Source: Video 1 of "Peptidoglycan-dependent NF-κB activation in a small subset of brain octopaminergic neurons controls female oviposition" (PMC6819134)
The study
The authors ask which octopamine-producing neurons of adult female flies are involved in changes of egg-laying when bacterial cell-wall peptidoglycan is present, using genetic mapping, egg counts and calcium imaging.

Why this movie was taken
It is the control (Ringer's saline) recording for the in vivo calcium imaging; a companion movie uses peptidoglycan. A living, immobilised, mated 5-7-day-old female (Tdc2-Gal4/UAS-GCaMP6s) has its head capsule opened to expose the brain. The calcium sensor GCaMP6s is in Tdc2 (octopaminergic) neurons; the region filmed is the VM II/III sub-clusters, near the ventral midline of the brain. Higher signal means higher calcium. Single panel, widefield, 25x water objective, one image every 500 ms. The protocol is 70-100 images before and 160 after adding 100 µL of solution, but this file has 96 frames, so which part is included and when the solution is added are not known. The display is blue to green; the colour scale is not explained. No scale bar or clock.

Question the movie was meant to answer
Does the GCaMP6s signal in these neurons change over the recording when Ringer's solution is applied, and if so how and when?

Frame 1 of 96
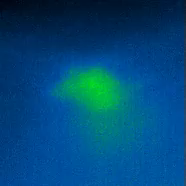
The octopaminergic neurons of the VM II/III sub-clusters sit near the ventral midline of this living mated female's brain, and they carry the calcium sensor GCaMP6s under Tdc2-Gal4. Tdc2 is the tyrosine decarboxylase that makes tyramine, the precursor of octopamine. In other work, octopamine is needed for ovulation and egg-laying, and neurons of this type release it when they fire. Firing opens voltage-gated calcium channels; the calcium that enters triggers release and also binds GCaMP6s, which brightens within a fraction of a second and decays over a second or more. At two images per second, single spikes will blur together, but sustained changes in activity should show. Ringer's saline carries no peptidoglycan, so this control tests whether adding fluid, with its mechanical and ionic disturbance, changes calcium by itself.

At the start, the cluster already gives a clear signal, strongest in one compact group with a fainter extension beside it, probably neurites or deeper labelled cells. Individual cell bodies cannot be told apart, because widefield light from several depths merges. This glow is the starting level: it reflects sensor amount as well as resting calcium, so one frame cannot say whether the neurons are firing or quiet.

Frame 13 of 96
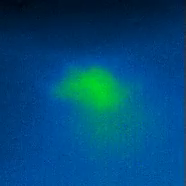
The VM II/III neurons hold their calcium close to the starting level over these six seconds. The GCaMP6s signal keeps the same strength ranking, with the compact group brightest and the fainter extension beside it. The core looks marginally brighter and smoother by the end, but that difference is about as small as the flicker and image noise between neighbouring frames, so I would not call it a response.

A burst shared by many of these neurons should have lifted the signal and let it decay over a second or more, and no such transient appears. The cluster is therefore either quiet or firing at a steady rate, with calcium entry balanced by pumping out and buffering; GCaMP6s brightness alone cannot separate the two. Activity in one or two cells could also be hidden in the merged light. Nothing here marks the arrival of Ringer's, so this stretch serves as a reference level, though whether it precedes the addition is unknown.

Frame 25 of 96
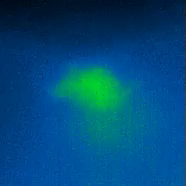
The VM II/III neurons show no shared burst for another six seconds, so the quiet stretch now spans about twelve. The GCaMP6s signal in the compact group neither climbs nor sags, so the slight brightening of the core that I mentioned earlier has not grown. The fainter extension gains about 2%, but the tissue around it gains nearly as much, which points to slightly more light or scatter and not to calcium entering the neurites. The cluster looks grainier for a second or two midway and then smooth again; part of the extension's gain comes with this grain, so it is a weak basis for a claim about firing.

The lack of a steady fall also suggests that bleaching of the sensor is slight so far, although a small rise in light or calcium could be cancelling it. There is still no sign of when Ringer's arrives, so this stretch cannot yet be called a non-response to it.

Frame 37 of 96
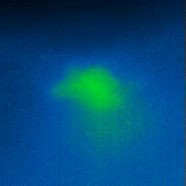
The VM II/III neurons still show no burst shared across the cluster, now for about eighteen seconds, but their GCaMP6s signal creeps up. The compact group gains between 1 and 2% over these six seconds, more than the scatter from image to image, and the fainter extension and the unlabelled tissue around it gain about 1% with it. A real calcium rise in the neurons should make the cluster stand out more from its surroundings, and it does not. A slow change in light or scatter is therefore the likelier cause, although a very small calcium rise cannot be excluded. A slow, low rate of firing could also hide here if each cell's small calcium rises are out of step and average out in the merged light.

The cluster keeps its place and outline to within a small fraction of its width, which makes it unlikely that movement is masking a burst. Nothing resembles the jolt that adding fluid might cause, although a gentle addition could leave no trace, so the time of Ringer's arrival remains unknown.

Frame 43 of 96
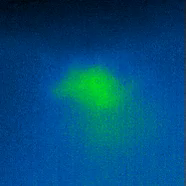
The VM II/III neurons go another three seconds without a shared burst, about twenty-one in all, while the slow creep in GCaMP6s signal continues. Compared with the start, the compact group is now nearly 4% brighter, the dimmer extension about 6% and the surrounding tissue about 4%. Because the surroundings rise as much in proportion as the cluster, this looks like a gradual optical change and not calcium slowly filling the neurons. At the very end the cluster turns grainy and its edge frays, but the unlabelled tissue around it does the same at the same instant, so this is image noise.

Calcium entry and removal therefore still appear close to balanced across the cluster as a whole. The cells stay in place, and nothing yet marks the arrival of Ringer's.

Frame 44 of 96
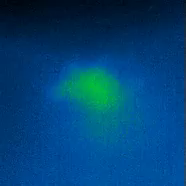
The VM II/III neurons lose GCaMP6s signal abruptly, within half a second, in the first change clearly larger than the earlier flicker. The compact group dims by about 13% and the fainter extension by about 16%. The unlabelled tissue loses a similar share, about 11%, and even the darkest margin loses about a sixth, so a drop in calcium is an unlikely main cause: unlabelled tissue should not dim in step with the neurons. The cluster's tapered side only looks shorter because it is dimmer; its edges have not moved. The speed argues the same way, because GCaMP6s releases calcium over a second or more, and even if these neurons suddenly stopped firing, their signal should fade over several images.

More probably, less light is reaching the brain or the camera, as could happen when added fluid disturbs the bath. This makes it the first candidate for the arrival of Ringer's, but that is a guess. A small calcium change could be hidden beneath the dimming.

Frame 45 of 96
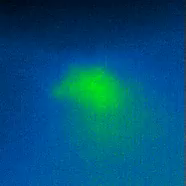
The VM II/III neurons regain their GCaMP6s signal within half a second and overshoot: the compact group ends about 5% brighter than just before the dip. The fainter extension returns about 7% brighter, broader and more diffuse, and the surrounding tissue gains 8 to 9%. The cluster therefore brightens least in proportion and stands out less from its surroundings, which is the opposite of what a burst should do. This supports the earlier reading that the dip came from a change in light or focus rather than from neurons falling silent.

The rise alone would not rule out calcium entry, because GCaMP6s can brighten this fast when neurons fire together, and widefield blur from deeper labelled neurites could spread some of the light. More probably, fluid moving over the brain changed how light reaches and leaves it, which would fit the arrival of Ringer's but does not prove it.

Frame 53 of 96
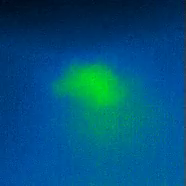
The VM II/III neurons stay brighter than before the disturbance over the next four seconds, with only a slight sag. GCaMP6s signal in the compact group eases by 1 to 2% from its peak and remains about 4% above its level before the dip. Had the rebound been a single shared burst, the sensor should have released most of its calcium by now, so this near-plateau favours changed light or focus over a brief burst of firing. The extension and surrounding tissue ease by a few per cent too, again in step with the cluster. Sustained firing could also hold a plateau, but the shared brightening of unlabelled tissue argues against it as the main cause.

The whole cluster has also moved a little toward the dark margin, most strongly in the last image, both edges shifting together without the group growing. The brain has therefore probably been nudged as well, which would fit fluid settling over it and could account for the blunter look of the tapered side. A modest lasting calcium rise in the extension cannot be excluded. If Ringer's did arrive at the dip, no delayed response has followed so far.

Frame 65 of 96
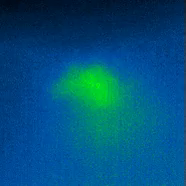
The VM II/III neurons keep their calcium steady for another six seconds, so the plateau after the brief dip now lasts about ten. GCaMP6s signal in the compact group neither rises nor decays. The bright specks that appear in its core at the end come with grain across the unlabelled tissue too, so they are noise and not single cells starting to fire.

Ten seconds is several times the sensor's decay, which makes a single burst at the rebound very unlikely. The fainter extension also stays broad and diffuse. A lasting change in focus or in the fluid above the brain would explain this most simply; the alternative, steady extra firing confined to deeper neurites, cannot be excluded from merged light. If Ringer's did arrive at the dip, its mechanical and ionic disturbance has not set off a visible calcium response in the cluster, either promptly or over these ten seconds.

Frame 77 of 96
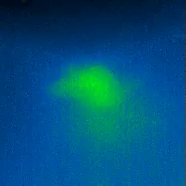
The VM II/III neurons show no burst for another six seconds, so the raised plateau after the dip now lasts about sixteen. GCaMP6s signal in the compact group eases by about 1%, and the bright specks seen in its core last time are gone, as expected of noise rather than single cells. The cluster's tapered side reaches about as far as before.

The extension also eases by about 1%, and the unlabelled tissue by slightly more, so the small fall is shared and is no sign that the neurons are quietening. It looks like part of the change at the dip slowly relaxing, as fluid or focus settling would do, with some bleaching possible. Extra firing confined to deeper neurites remains conceivable but does not explain why unlabelled tissue follows the same course. If Ringer's arrived at the dip, slower effects are now partly tested too: a gradual ionic or osmotic disturbance strong enough to depolarise many of these neurons could have produced a slow climb by now, and none is visible. A response that takes longer, or a change in only a few cells, could still be missed.

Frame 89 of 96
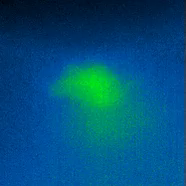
The VM II/III neurons keep their calcium steady for another six seconds, so the plateau after the brief dip now lasts about twenty-two, roughly as long as the steady stretch before it. GCaMP6s signal in the compact group neither climbs nor sags, and the extension stays broad and diffuse. The grain that roughens the cluster at the end covers the unlabelled tissue as well, so it is noise and not firing in single cells.

The lack of a slow fall matters as much as the lack of a rise: if these neurons were firing at some resting rate, nothing has visibly silenced them, and bleaching has not dimmed the sensor noticeably. If Ringer's did arrive at the dip, fluid alone has moved the cluster's calcium in neither direction so far. That is what a useful control needs, but the time of addition is still a guess, and small or opposing changes in a few cells would be lost in the merged light.

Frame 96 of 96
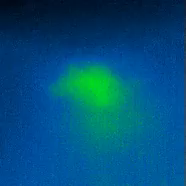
The VM II/III neurons show no burst through the last three and a half seconds, so the recording ends on a plateau of about twenty-five seconds after the brief dip. GCaMP6s signal in the compact group sags by 1 to 2% as the cluster briefly jolts toward the dark margin and back, so slight movement or bleaching can explain it. The extension is as diffuse as before. The grain that briefly roughens the core covers unlabelled tissue too, so it is noise.

Across about forty-eight seconds, the changes were a slow shared creep upward, the half-second dip, and a rebound that left cluster and surroundings several per cent brighter. All were shared with unlabelled tissue, so they were probably optical. No shared burst, slow climb of the cluster above its surroundings or lasting silencing is visible. If Ringer's arrived at the dip, which remains a guess, fluid alone shifted the light but not clearly the cluster's calcium. A change with peptidoglycan would then have to exceed this shift and stand out from the surrounding tissue. Responses in a few cells, or ones that start later, remain untested.

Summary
The octopaminergic VM II/III neurons showed no clear calcium response in about 48 seconds; nearly all the brightness changes were shared with unlabelled tissue. When such neurons fire, calcium enters through voltage-gated channels, triggers octopamine release and brightens GCaMP6s; pumps and buffers then bring it back down. From 0 to 21 s the compact group crept up by nearly 4%, the extension by about 6% and the surrounding tissue by about 4%. At 21.5 s the compact group dimmed by about 13% for one image, and the surroundings by a similar share. By 22 s everything had rebounded past its earlier level: the compact group by about 5%, the extension by 7 to 8% and the surroundings by 8 to 10%. Over the next few seconds the whole cluster moved slightly toward the dark margin, and the extra brightness then partly eased by the end. Because the cluster brightened least in proportion, and the dip was faster than GCaMP6s normally releases calcium, the cause was probably light, focus or fluid over the brain. No shared burst, slow climb above the surroundings or lasting silencing appeared.

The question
The movie answers this partly. The displayed GCaMP6s signal does change: the compact group is about 3% brighter at 18 s, 8% at 32 s and 5 to 6% at the end than at the start. The surrounding tissue changes similarly or more, so this is not evidence of a calcium response. A shared burst of 2% would have stood out, and none did; a brief rise in one small part of the cluster below about 5% could be missed. The addition is not marked. The dip at frame 44 is the best candidate, because the companion peptidoglycan movie also has an abrupt, field-wide change near its middle, around frame 49. There the cluster falls by about 36% on the display, but its surroundings fall by about half, so those pixels alone do not separate calcium from optics either. One animal and merged widefield light also leave small, late or single-cell responses untested, and the percentages are on the display's scale, not calibrated fluorescence changes.

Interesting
1. The cluster and unlabelled tissue stayed brighter after the dip, the cluster least in proportion. Deeper neurites might hold extra calcium, but added fluid changing light or focus is more likely. Confidence in a neural cause is low. Two-photon imaging with a calcium-insensitive red marker would separate them.

2. The cluster produced no visible shared burst in 48 seconds. These neurons may be quiet or fire out of step in an immobilised female; opening the head could also suppress them. In other work, two octopaminergic neurons of the fly's abdominal ganglion fired few spontaneous spikes in baseline patch recordings (PMC11327148), so quiet is plausible here. Confidence is moderate for the absence, low for the cause. Longer single-cell imaging or patch recordings, with a depolarising stimulus to show the sensor responds, would test this.

3. The compact group stayed brighter than its tapered side throughout. Its cells could have higher resting calcium, but more sensor or more overlapping cells is just as plausible. Confidence is high for the pattern, low for its meaning. Lifetime imaging of a calibrated calcium sensor, or calcium-free saline, would help.

